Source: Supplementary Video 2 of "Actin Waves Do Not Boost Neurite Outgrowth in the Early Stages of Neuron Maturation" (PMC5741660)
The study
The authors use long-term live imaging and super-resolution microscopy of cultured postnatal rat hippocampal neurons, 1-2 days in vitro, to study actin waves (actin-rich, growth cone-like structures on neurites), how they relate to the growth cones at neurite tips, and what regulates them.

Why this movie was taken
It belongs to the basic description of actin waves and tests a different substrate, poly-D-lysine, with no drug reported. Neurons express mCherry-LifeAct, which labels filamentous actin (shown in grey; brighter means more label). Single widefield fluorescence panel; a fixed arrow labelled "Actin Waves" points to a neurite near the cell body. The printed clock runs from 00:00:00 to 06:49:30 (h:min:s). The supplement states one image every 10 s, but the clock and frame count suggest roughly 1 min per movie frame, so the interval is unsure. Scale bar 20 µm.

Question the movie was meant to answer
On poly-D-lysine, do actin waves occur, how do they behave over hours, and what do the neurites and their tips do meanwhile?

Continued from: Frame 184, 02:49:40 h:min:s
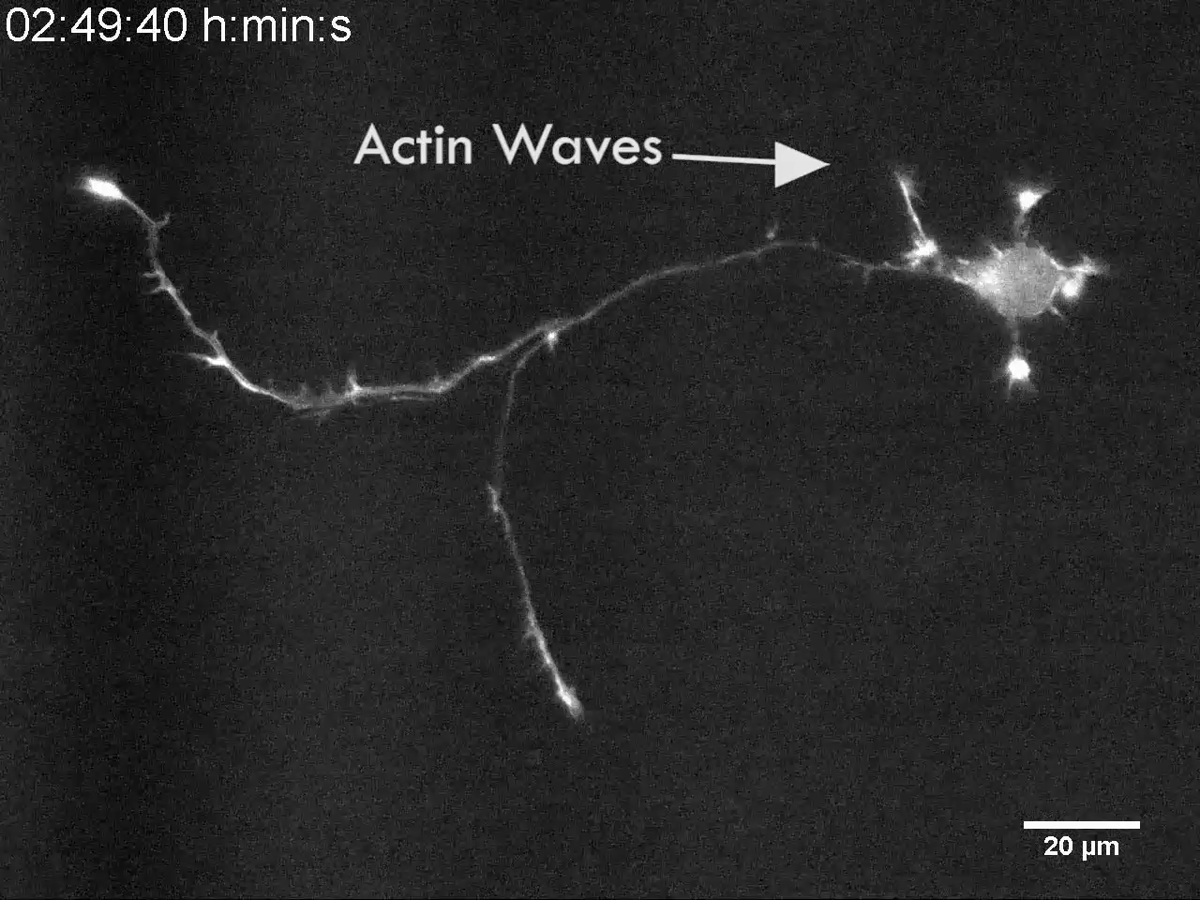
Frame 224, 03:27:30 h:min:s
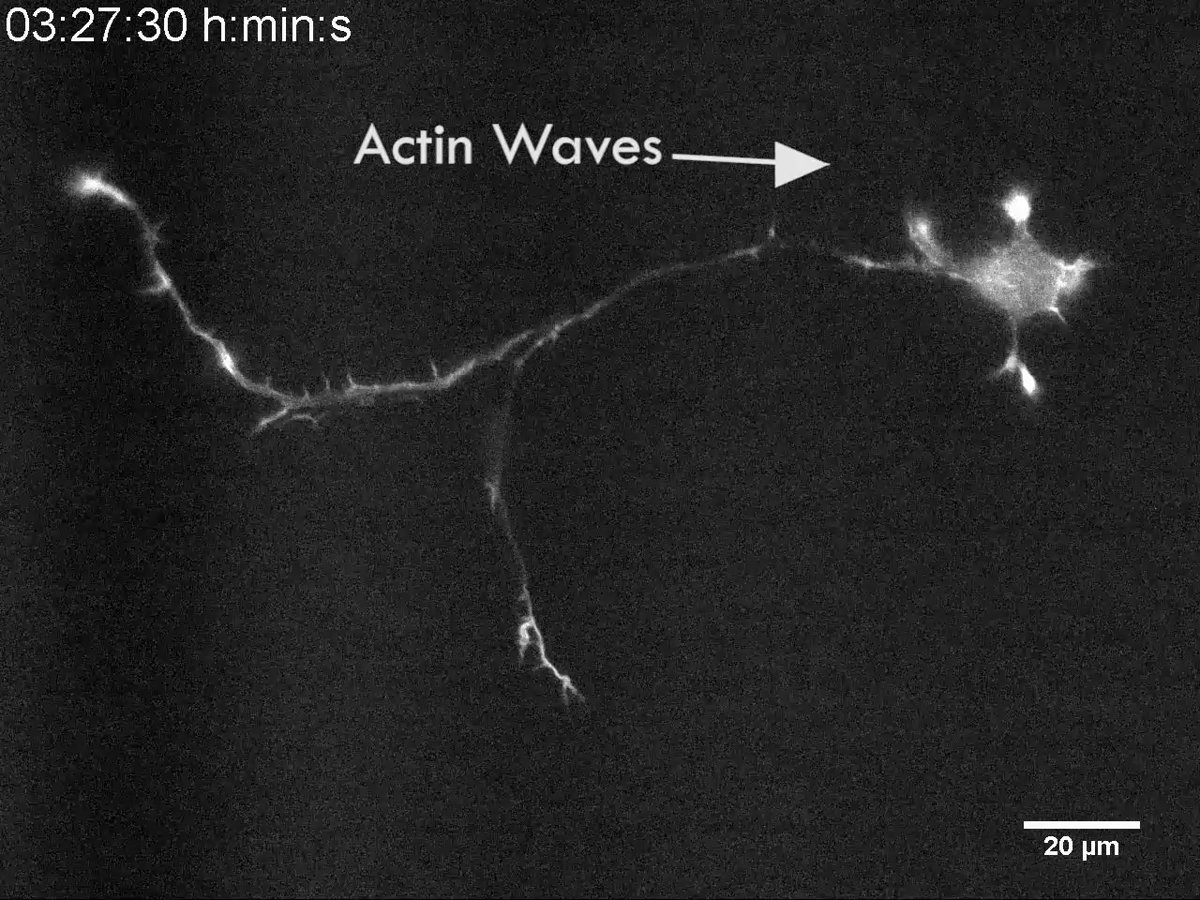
The neuron is putting its actin into side protrusions instead of net outgrowth. On the shorter branch, the long-standing side spur roughly 12 µm behind the tip grew again and is now a hooked, actin-rich arm of about 4 µm, while the tip carries filopodia and has lost about 4 µm, mostly by 03:10. At the bend of the farther branch, short side filaments have become an oblique process of about 6 µm, perhaps an early collateral, though no microtubule marker shows whether it will stabilise. Patches on the last stretch flared and faded at recurring sites without reaching the tip, so here they act as local hot spots rather than as another wave. The farther tip gained about 3 µm by 03:01, a possible response to the wave that refilled it, then lost it again as it opened into filopodia at 03:08 and recapped by 03:15.

Near the soma, the side process stretched to about 25 µm by 02:56, collapsed by 03:08 and is now a blunt, capped stub. Actin on the proximal neurite now lies beyond its root, up to 10 µm or more outward, and the old junction patch has dispersed. This may be a wave departing, but an arm lying along the shaft fits too.

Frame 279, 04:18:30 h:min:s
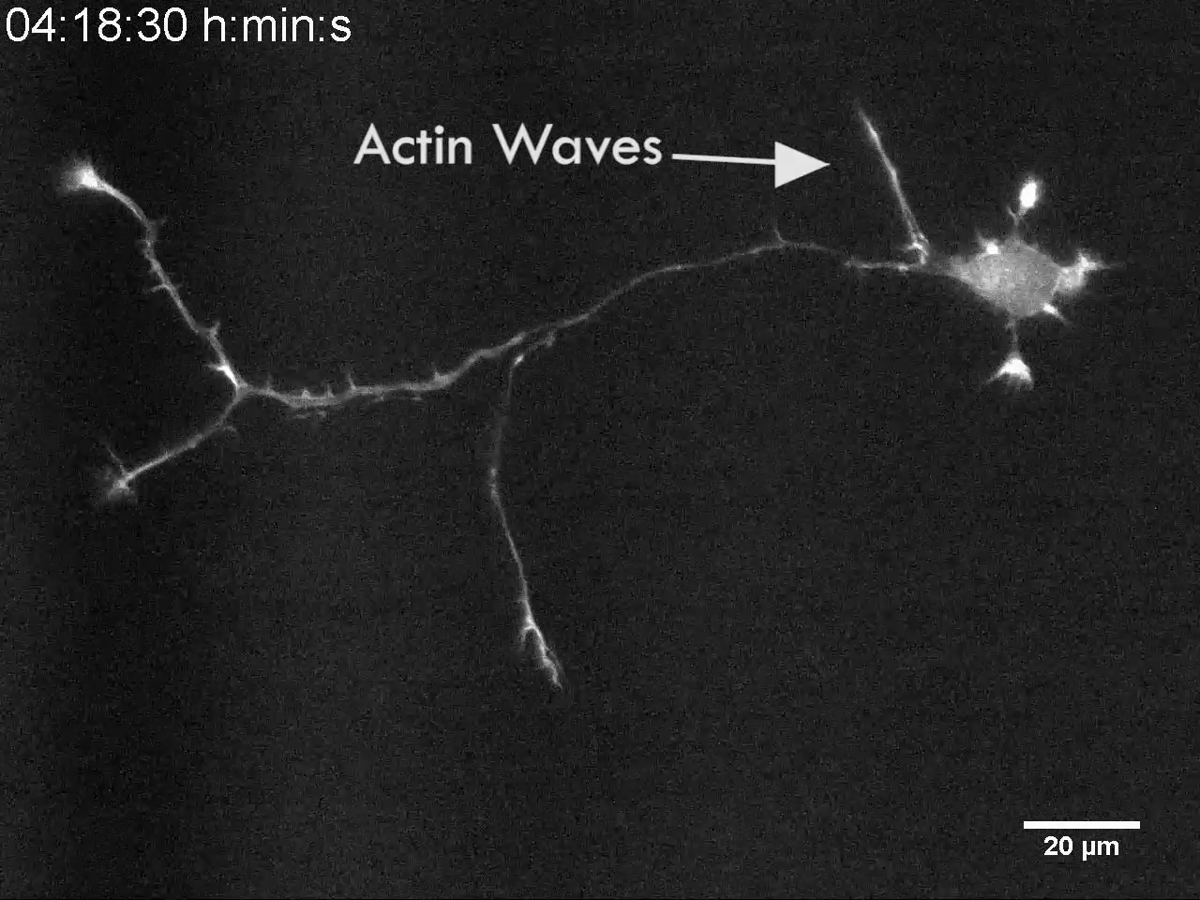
The neuron has converted the short process at the farther branch's bend into a true collateral with its own growth cone, the clearest net outgrowth so far. It capped with actin by 03:43, lengthened about 12 µm by 03:52, paused, then grew again at roughly 1 µm/min to about 27 µm. Microtubules have probably entered it, though none are labelled. The farther tip stayed put, and the shorter branch pulled back about 3 µm.

The proximal neurite has launched another wave. A spiky actin patch gathered just beyond the side process's root by 03:34, then moved outward minute by minute. Its leading edge reached the filopodium-bearing bend, some 20 µm farther, by 03:43, near 2 µm/min, while shaft actin behind it thinned. No separate strand was obvious beside the shaft this time. The patch spread out, left remnants partway and had dispersed by 03:47. It stopped where the earlier two runs did, so it reached no growth cone; adhesion, shaft geometry or a limited actin supply could set that limit.

The side process gathered a massive cap at its root at 03:52, then spent it on a 28 µm thread, another probe. Below the soma, the paired beads opened into a fan, probably a stalled growth cone regaining adhesion.

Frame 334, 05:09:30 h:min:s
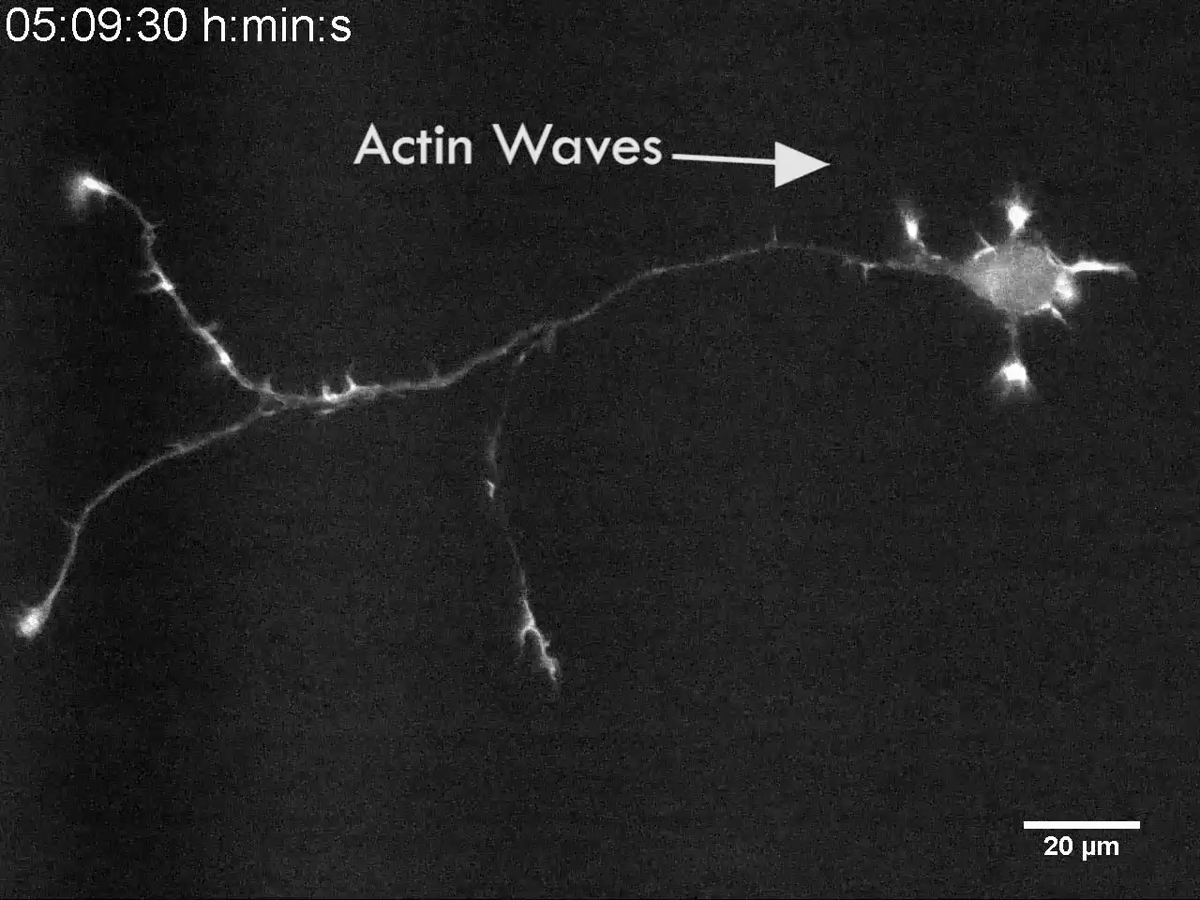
The collateral has become the neuron's main site of outgrowth. Its growth cone advanced about 28 µm, turning as it went, in an uneven rhythm: roughly 6 µm by 04:26, slow progress until 04:44, a spurt of about 13 µm by 04:53 (near 1.5 µm/min), then almost none after 05:01. Its shaft stayed dim behind a dense cap, which fits strong actin-adhesion coupling at the tip and probably microtubules following. No actin patch travelled into it before the spurt; a patch did flare near its base around 04:55–05:08 but stayed there. This advance therefore did not need a visible wave. Both older tips stalled, while shaft patches flared locally.

Beside the soma, one short process handed its actin to another. Around 04:48 its growth cone touched a neighbouring process opposite the axon-like neurite through a thin thread. The dense actin body then moved about 14 µm along this thread in 8 min, leaving a small tip behind. It joined the neighbour, which became a dense spike of about 10 µm. Growth cone migration along the cell's own neighbouring process is the likeliest reading.

The side process withdrew from about 28 µm to a capped stub; a spur on the neurite beyond it stayed fixed, so no wave left. The fan below the soma recompacted by 04:35.

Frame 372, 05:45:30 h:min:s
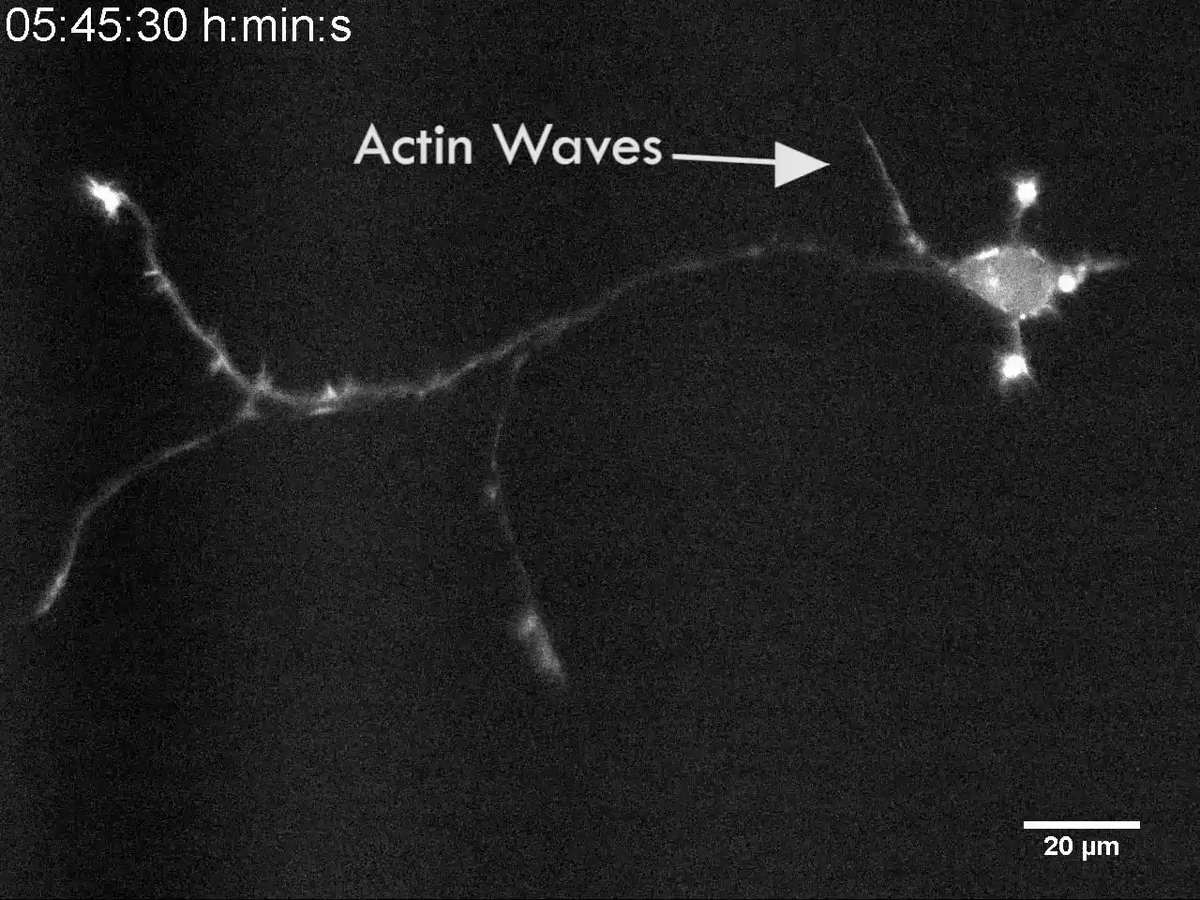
The side process near the soma has turned its compact actin cap into another long probe, not a departing wave. It grew from about 9 µm to 18 µm by 05:21, then to roughly 30 µm by 05:27 (near 2 µm/min), losing its cap as it thinned. The bundle probably drew on actin stored in the cap. It held that length until about 05:39 and now measures about 24 µm, though focus loss may hide its end. Actin stays at its root, and no patch moves down the neurite.

The collateral's outgrowth has ended, at least for now. By 05:15 its dense cap had spread into a spindle along the last stretch, and by 05:21 the tip had pulled back some 4 µm, where it stays. Weakened adhesion or nucleation could explain both. Both older tips also fail to advance. Actin flared near the shorter branch's fork around 05:15–05:21 and then faded, again a local hot spot. Opposite the axon-like neurite, the somatic spike stretched by 05:27 and is now faint beside a compact actin ball.

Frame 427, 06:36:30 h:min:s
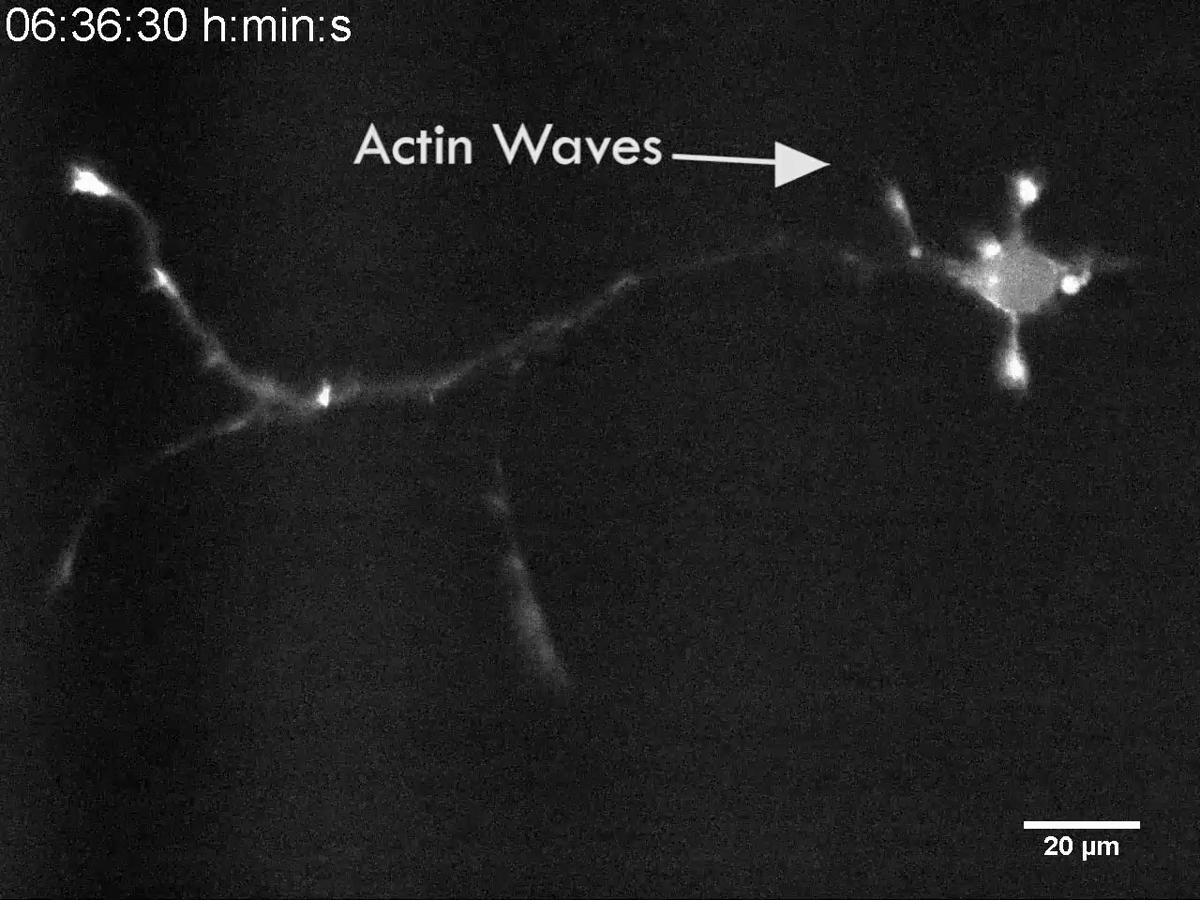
The neuron has moved actin from the soma into the side process, most simply a slow wave. The thread first withdrew from about 24 to 9 µm by 06:02. Dense actin then spread out of the soma along the proximal neurite, reaching the root by about 06:12. By 06:18 it appeared just beyond the root, and the strip behind it cleared. The patch moved on steadily and now sits almost 10 µm past the root, roughly 0.4 µm/min, within a process of about 15 µm. Successive nucleation coupled to adhesion would do this; actin transport within the regrowing process also fits.

The farther branch shows both behaviours. Three patches flare and fade at different times but mostly stay within a micrometre or two of their sites, so adhesions or branch-point machinery probably nucleate actin there. Between 06:12 and 06:20, however, one patch advanced about 17 µm to the outermost site, near 2 µm/min. It spread thin midway while that site flared by itself, so a short wave is likely but not certain. It stopped there, short of the tip.

The collateral retracted another 3–5 µm, mostly by 06:09, and dimmed, partly from defocus. The farther tip fluctuated by about 3 µm, and the shorter branch made no clear advance.

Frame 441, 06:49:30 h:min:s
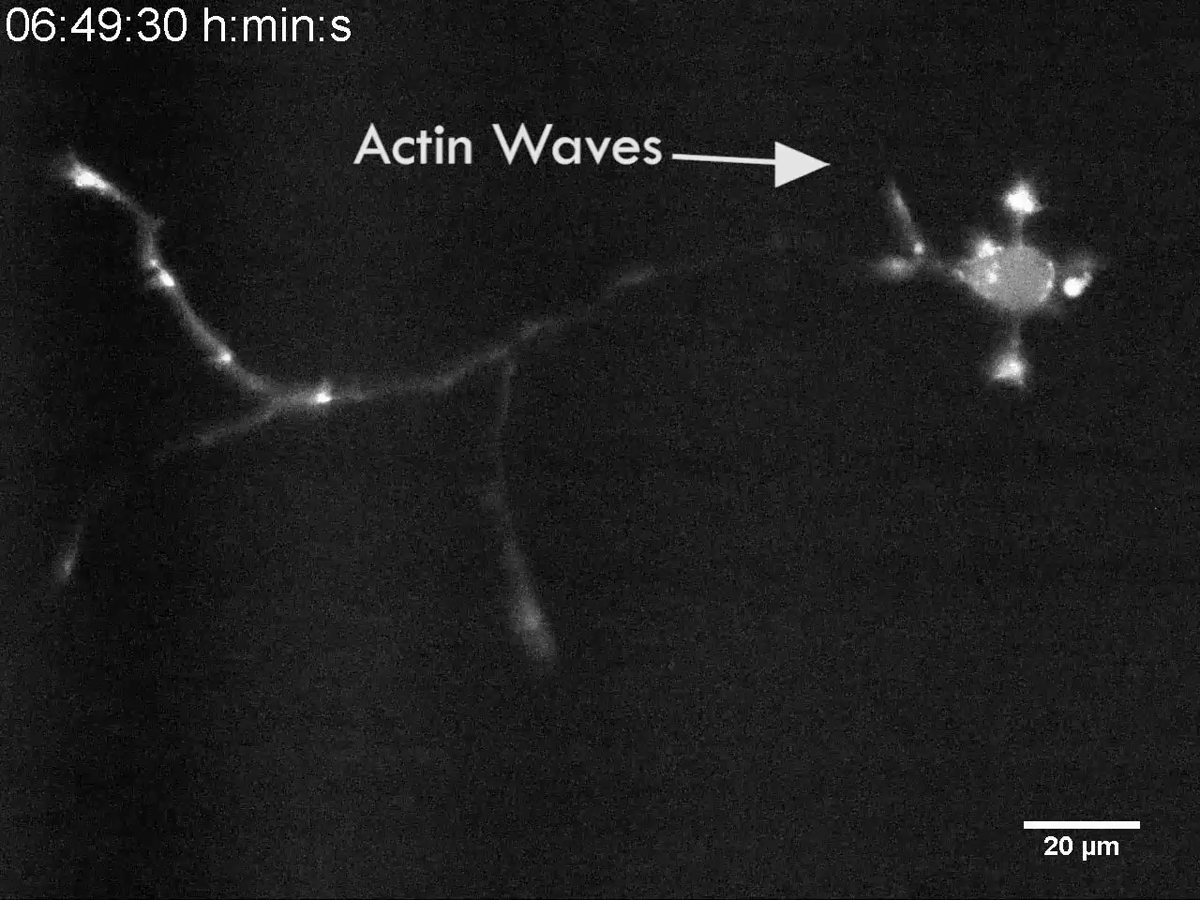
The neuron ends the recording with a fresh actin patch on the proximal neurite, a possible nascent wave that has not yet travelled. Filaments began to build just beyond the side process's root around 06:40, formed a sharp streak by 06:45 and then thickened into a spindle about 4 µm past the root. Its centre barely moved, so local nucleation at the recurring junction site fits best.

The actin that had entered the side process was probably used in another probing cycle: the patch thinned as the process reached roughly 22 µm by 06:43, then the thread withdrew to about 13 µm by 06:47. Delivered actin thus accompanied an extension that did not last.

The farther branch again flares at its established sites, while its tip cap loosens into filopodia without advancing. The collateral held its length within about a micrometre, so its retraction has paused.

On poly-D-lysine, then, this neuron repeatedly makes growth cone-like actin patches that travel. Proximal ones died at a bend in the neurite, one on the farther branch was followed into a growth cone, and none was followed from soma to a long neurite's tip. The collateral's main spurt came without one.

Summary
This young hippocampal neuron keeps building and dismantling actin networks at neurite tips, shaft sites and a side process beside the soma. Tips advance when polymerisation and adhesion outweigh rearward flow, presumably with microtubules consolidating the gain.

The side process cycled throughout between a capped stub of about 9–10 µm and a thread of up to 33 µm (02:37). From its root, three growth cone-like patches ran outward along the proximal neurite for about 16–20 µm at 1–2 µm/min (about 00:43–01:04, 01:13–01:29 and 03:34–03:43), and a smaller one ran about 9 µm near 02:28–02:38. The three long runs ended at the same bend. On the farther branch a patch travelled 25 µm into the growth cone between 02:24 and 02:40. Late on, actin crept from the soma into the side process (06:02–06:36).

Net outgrowth came from a collateral at the farther branch's bend. It had its own growth cone by 03:43 and advanced until about 05:01, including a 13 µm spurt by 04:53, then withdrew about 10 µm. The farther tip fluctuated around its starting position, and the shorter branch ended roughly 8–10 µm behind its start.

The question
Largely answered for this cell. On poly-D-lysine, patches that look and move like actin waves do form and travel outward, mostly from the side process's root where the authors' arrow points. Their speeds of about 1–2 µm/min are at or below the 2–3 µm/min reported for hippocampal neurons in cultures that used poly-lysine, with or without laminin [PMC4805541]. Most died partway. Only the 02:24–02:40 run was followed to a growth cone on a long branch, and it began on the distal shaft; its tip gained about 3 µm by 03:01 and lost it by 03:09. The first two proximal runs were accompanied by a strand beside the shaft, so they could also be growth cones of short-lived arms. Older tips stalled or retracted, while the collateral grew without a visible wave entering it (compare 02:49:40, 05:09:30 and 06:49:30). Focus drifted, and this is one cell without a matched laminin comparison.

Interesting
1. Actin flares recur at fixed sites on the farther branch, and travelling patches start or stop at such sites: the 02:24 run began at one, a 06:12–06:20 run ended at one, and all three long proximal runs stopped at the same filopodium-bearing bend. Stable adhesions or nucleation machinery could hold them there. I am fairly confident of the recurrence, but not of the cause. Imaging LifeAct with paxillin or Arp2/3 markers, then inhibiting Arp2/3, would test it.

2. The shorter branch lost about 8 µm between 02:49 and 05:09, partly while the collateral grew. Branches may compete for microtubules, membrane or transported cargo. Confidence is low: about half of the loss came before the collateral appeared, and the shorter branch did not recover when the collateral retracted. Severing or locally stalling the collateral, with a tubulin label, should spare the shorter branch if they compete.

3. The side process often lost its dense cap as its thread lengthened, for example at 05:15–05:27, and at 02:36–02:40 dense actin gathered at its root before a 31 µm thread collapsed within about 3 min. A shared actin pool may switch between branched and bundled networks. Confidence is moderate for the alternation and low for the mechanism. Photoactivating cap actin would show whether it enters the thread; formin or Arp2/3 inhibition should shift the cycle.

